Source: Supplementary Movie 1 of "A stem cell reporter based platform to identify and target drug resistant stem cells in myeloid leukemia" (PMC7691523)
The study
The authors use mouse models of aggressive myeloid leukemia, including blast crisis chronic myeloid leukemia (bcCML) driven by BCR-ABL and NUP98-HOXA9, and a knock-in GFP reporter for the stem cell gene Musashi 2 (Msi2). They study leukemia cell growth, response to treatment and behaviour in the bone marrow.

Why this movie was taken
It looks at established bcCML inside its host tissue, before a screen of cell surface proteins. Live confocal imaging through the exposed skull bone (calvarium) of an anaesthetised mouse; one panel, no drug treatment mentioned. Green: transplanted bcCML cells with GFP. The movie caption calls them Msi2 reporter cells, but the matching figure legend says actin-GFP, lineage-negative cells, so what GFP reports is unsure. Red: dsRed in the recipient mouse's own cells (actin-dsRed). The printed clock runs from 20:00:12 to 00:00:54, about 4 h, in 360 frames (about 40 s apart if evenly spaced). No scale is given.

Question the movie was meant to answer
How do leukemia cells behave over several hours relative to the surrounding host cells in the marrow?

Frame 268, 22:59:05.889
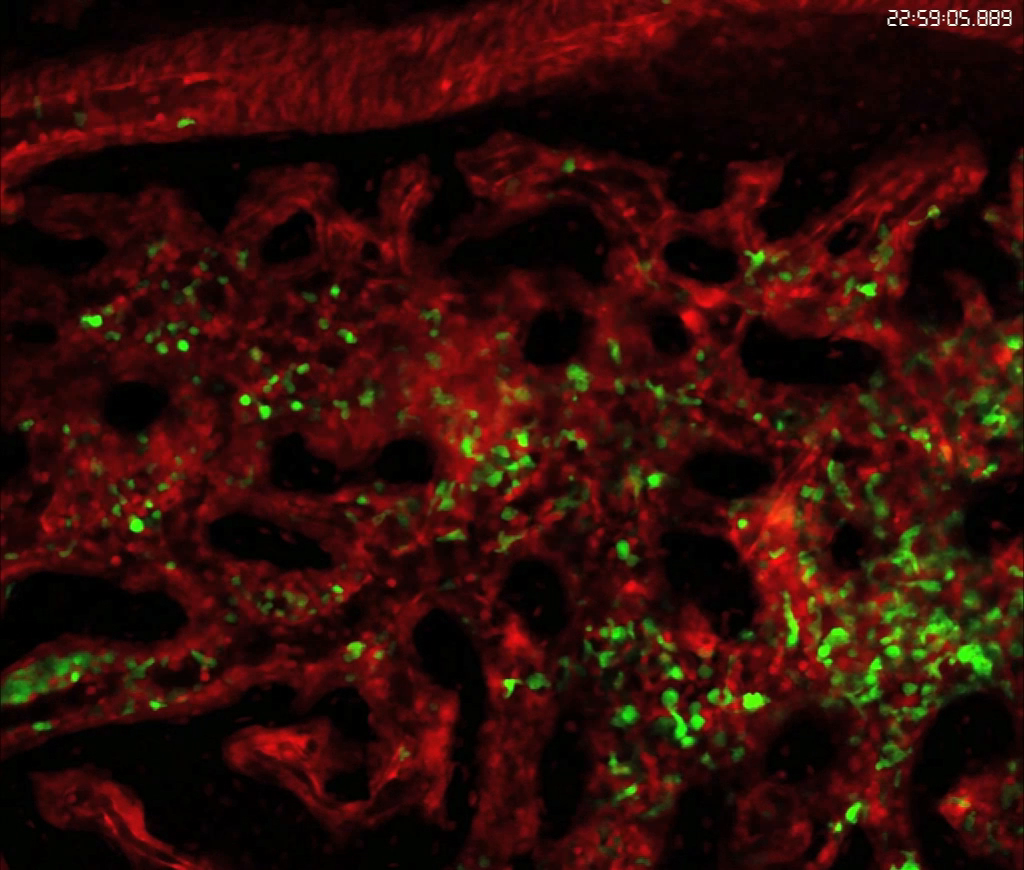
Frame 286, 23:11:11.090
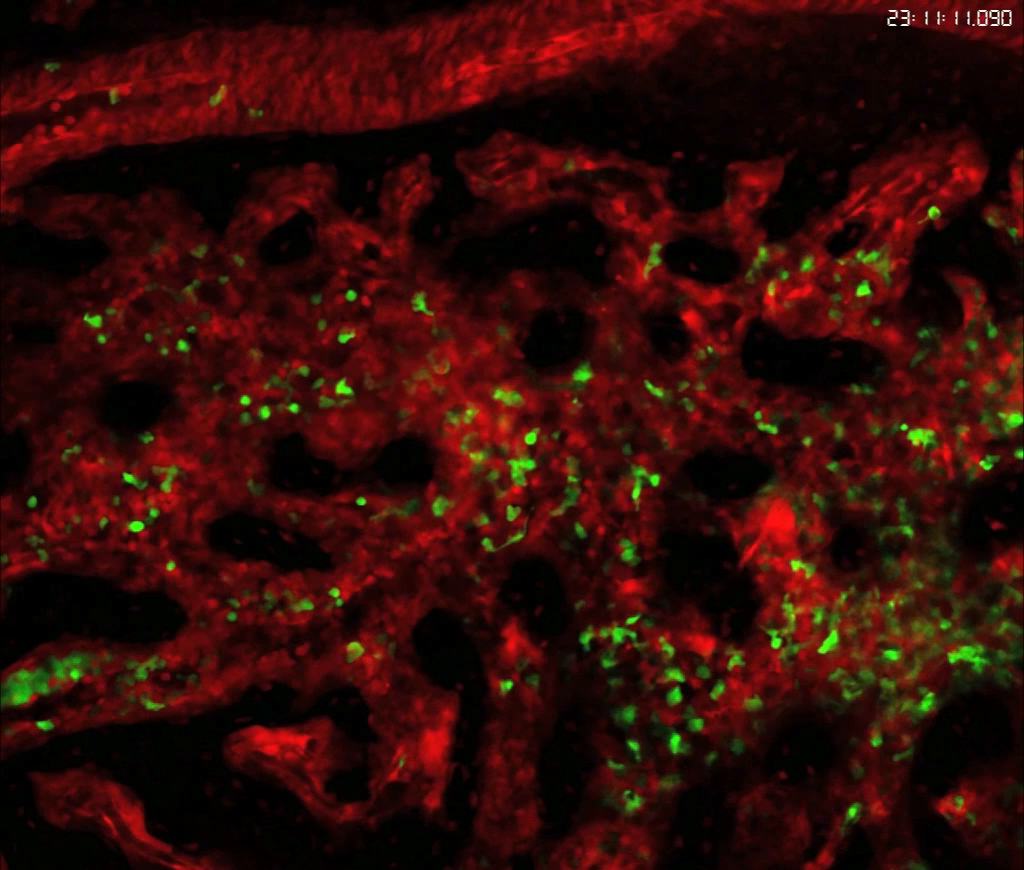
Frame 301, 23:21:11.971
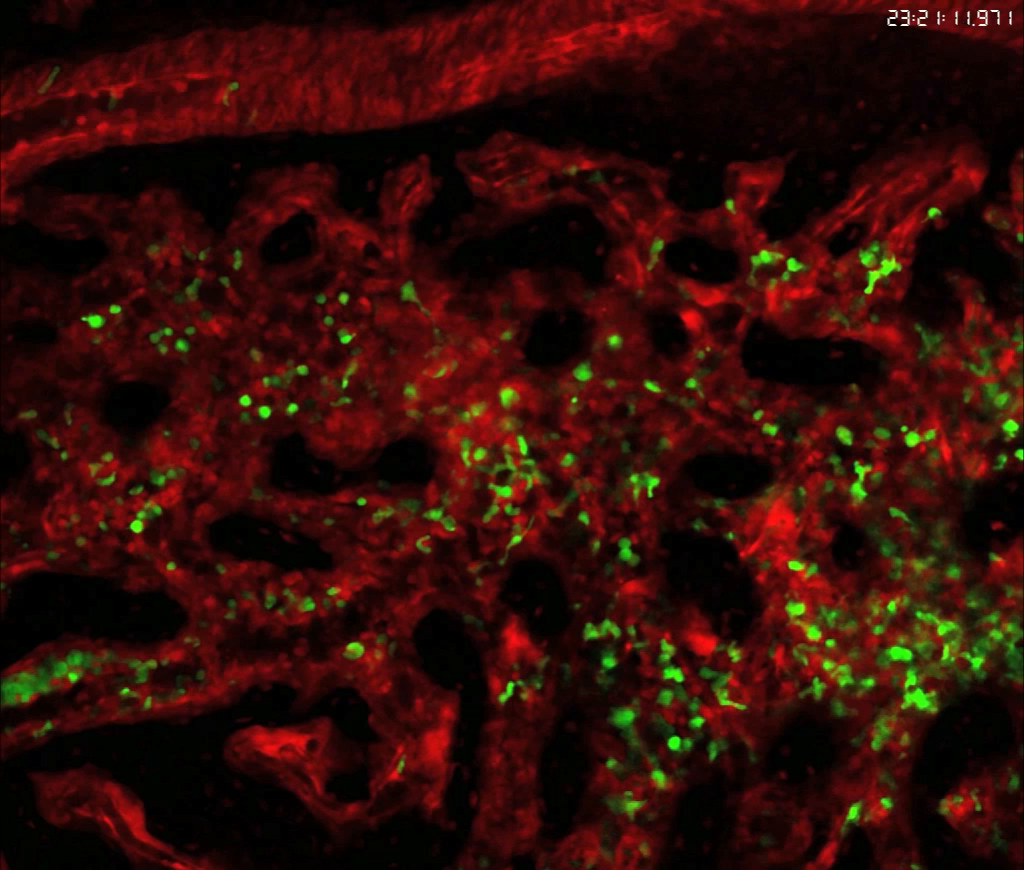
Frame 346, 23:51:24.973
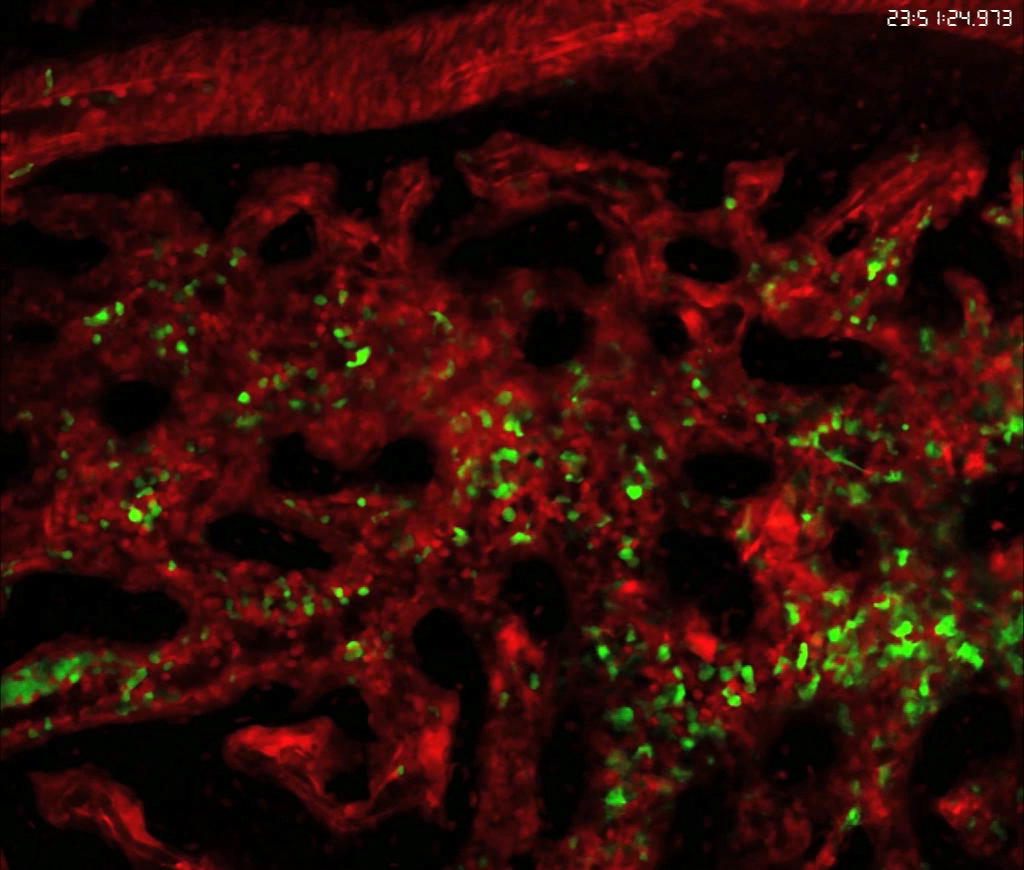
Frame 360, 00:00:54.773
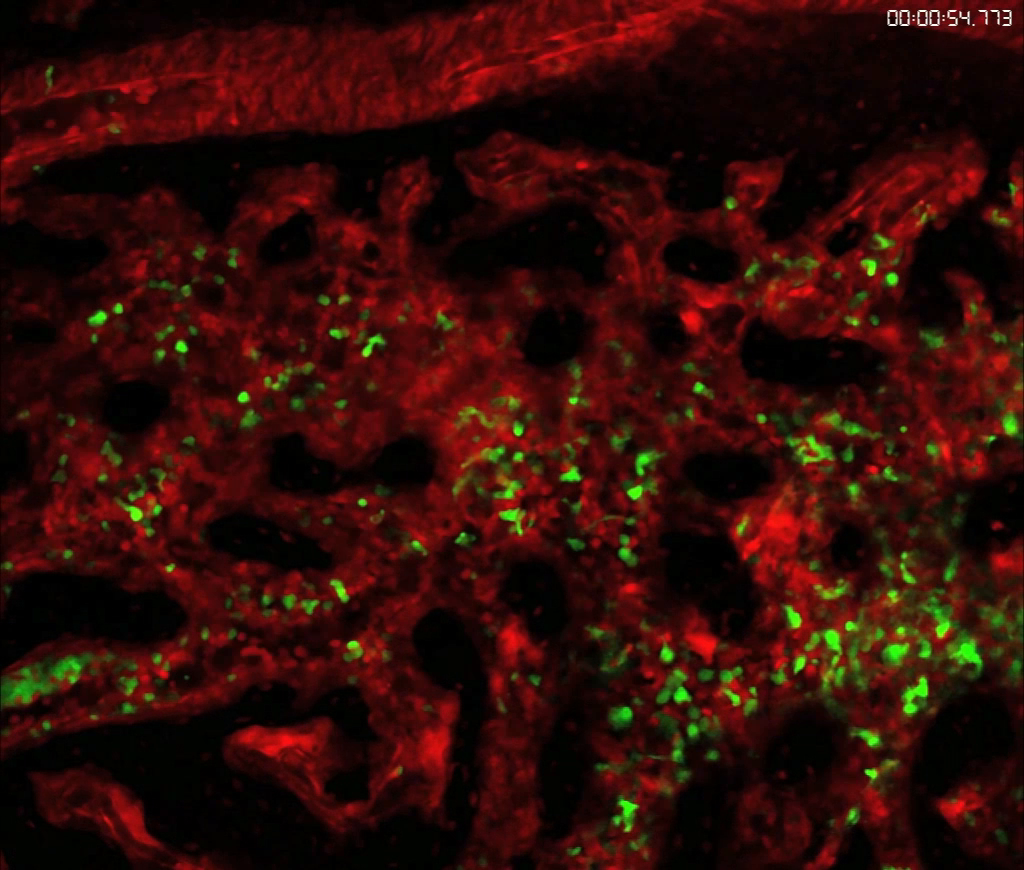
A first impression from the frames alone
Apparent exit of a leukemia cell through the wall, with a return to the wall and no onward journey. Seen, in the full-rate frames described in the notes: a slender GFP cell spans the wall, narrows at the wall line, lies outside within about 3 min, crawls to the outer margin, later touches the wall again and goes back out, and an upright cell is still there at the end. Known: leukocyte diapedesis takes minutes, and reverse movement is described for neutrophils. Inference: a blast may leave the blood into tissue other than marrow and linger around the vessel, which would make it a possible extramedullary or perivascular niche. In one plane, a cell creeping over a curved wall could look the same.

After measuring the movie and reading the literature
Leukemia-derived cell squeezes out through a vessel wall
In one movie of a living mouse, one green cell from the transplanted leukemia appears to push out through a thick blood vessel wall in about two minutes, comes back to the inner lining half an hour later without re-entering the blood, and stays in the wall's outer layers until the end.

What is missing comes first: this file has one optical plane, no endothelial label and no blast marker, so passage in three dimensions, the vessel type and the state of the cell cannot be tested.

The movie shows leukemia in skull marrow, with a striated, muscular-looking vessel along the top. Its slit is blood-filled: host red cells flicker in it and along its lining. Green cells are nearly absent there early and more frequent late, though not steadily.

The reported sequence is there, for one cell. A green cell crosses the slit out of focus (262-267), is a rod through the upper lining at 268-270 and lies wholly outside by 271, about two minutes. From 268 its track has no gap. It crawls to the outer margin, about 30 um away, comes back at 303-309 until its tip touches the lining, leaves again, and at the end stands upright in the wall. The scale is my estimate from Fig 2e. A second cell, on the opposite wall at 325-360, shows a partial exit and no return. How many green cells touched the wall without leaving was not counted; one clearly stayed inside.

For true passage: the two-lobed shape at the wall, with a green dip at y=95 in 269-270 and again in 304-308, and a brighter cell outside than during crossing. Against it: the dip is elsewhere in five neighbouring frames and lies 4-7 px outside the lining; the width does not clearly narrow; sharpness rises little; and the cell on the lower lining was brighter (about 200) than the cell outside (55-148), which weakens the early link. I still hold diapedesis of this one cell as most likely, about 75%. Drift and splices do not explain it.

Cause is untested. GFP marks leukemia-derived cells, which may include mature myeloid progeny, and scalp removal and drilling make ordinary inflammatory recruitment a strong candidate. The return is not reverse transmigration, which requires re-entry. A niche goes far beyond one cell lingering for an hour.

The paper does not report the event; Fig 2e crops this vessel out, and Fig 6 counts cells in and out of vessels. Exit followed by crawling in the pericyte layer is known for neutrophils, and extravasation in AML calvarium for healthy cells. What is left as new is one leukemia-derived cell doing this in a skull vessel: a new case of a known kind. A labelled z-stack movie under an undrilled skull would decide.

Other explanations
1. A cell creeping over a curved wall on one side only, about 15%. For: one plane; dim in the slit, so out of focus; no width waist; only a small change in sharpness. Against: bright 30 um from the lining, where a luminal cell should lie out of plane; two lobes at the wall on exit and return.
2. Two different cells joined. About 15% for the link 258 to 268 (dim frames, brightness change, a second GFP cell 30-45 px away); about 2% after 268. Losing the early link leaves the crossing at 268-271 but removes the evidence that the cell arrived with the blood.
3. A fixed dip made by depth or an overlying wall structure and not by a gap: cannot be told apart here; the gap stays inferred.
4. Drift, focus jump or splice: below 1%.
5. Cause: ordinary inflammatory recruitment of mature GFP+ myeloid progeny after scalp removal and bone drilling, about 50%, compatible with diapedesis. For: GFP cells appear late in this vessel; drilling in Methods. Against: neither GFP blobs nor host red transients rise steadily. Untested: cell maturity.
6. Extramedullary niche: below 5%; one cell for 1 h and a partial second.

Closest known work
Nearest opened: PMC9672103 (passages): neutrophils leave inflamed venules, crawl about 20 min in the wall along pericytes and leave at preferred sites. Same: exit, then lingering in a contractile-cell layer. Differs: neutrophils in inflamed cremaster and ear skin, with labels for the layers. Left as new: a leukemia-derived cell doing something similar in a skull vessel, n = 1 plus one partial.
PMC8284598 (opened, passages): neutrophil reverse migration is defined by re-entry into the lumen; this cell does not re-enter.
PMC5766835 (opened, passages): AML calvarium imaging with intra- and extravasation, of healthy hematopoietic cells.
PMC6446728 (opened, passages): AML cell motility and mobilisation in calvarium; no outward wall crossing in the passages read.
PMC6372527 (opened, passages): review of tumour cell diapedesis in blood cancers.
PMC9715433 (abstract only): stepwise lymphocyte exit with crawling in a perivascular channel and hot spots.
Nine searches of openly licensed papers found no live record of a blast-crisis CML cell leaving a muscular-looking vessel; closed papers were not searched.

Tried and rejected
A nearest-neighbour track from 258 lost the dim cell at 263; replaced by segmentation lists and a fixed-window track, with 262-267 judged by eye. Waist by width: no clear narrowing. Waist by intensity: consistent in 269-270 and 304-308, not in 268, 271, 303, 309, 310. Red adherent cells as an inflammation clock: no steady rise, 0.043 early, 0.011 lowest, 0.087 highest, 0.05 late. Exit in Movies 2-3: none seen, sampled too thinly to count as absence.

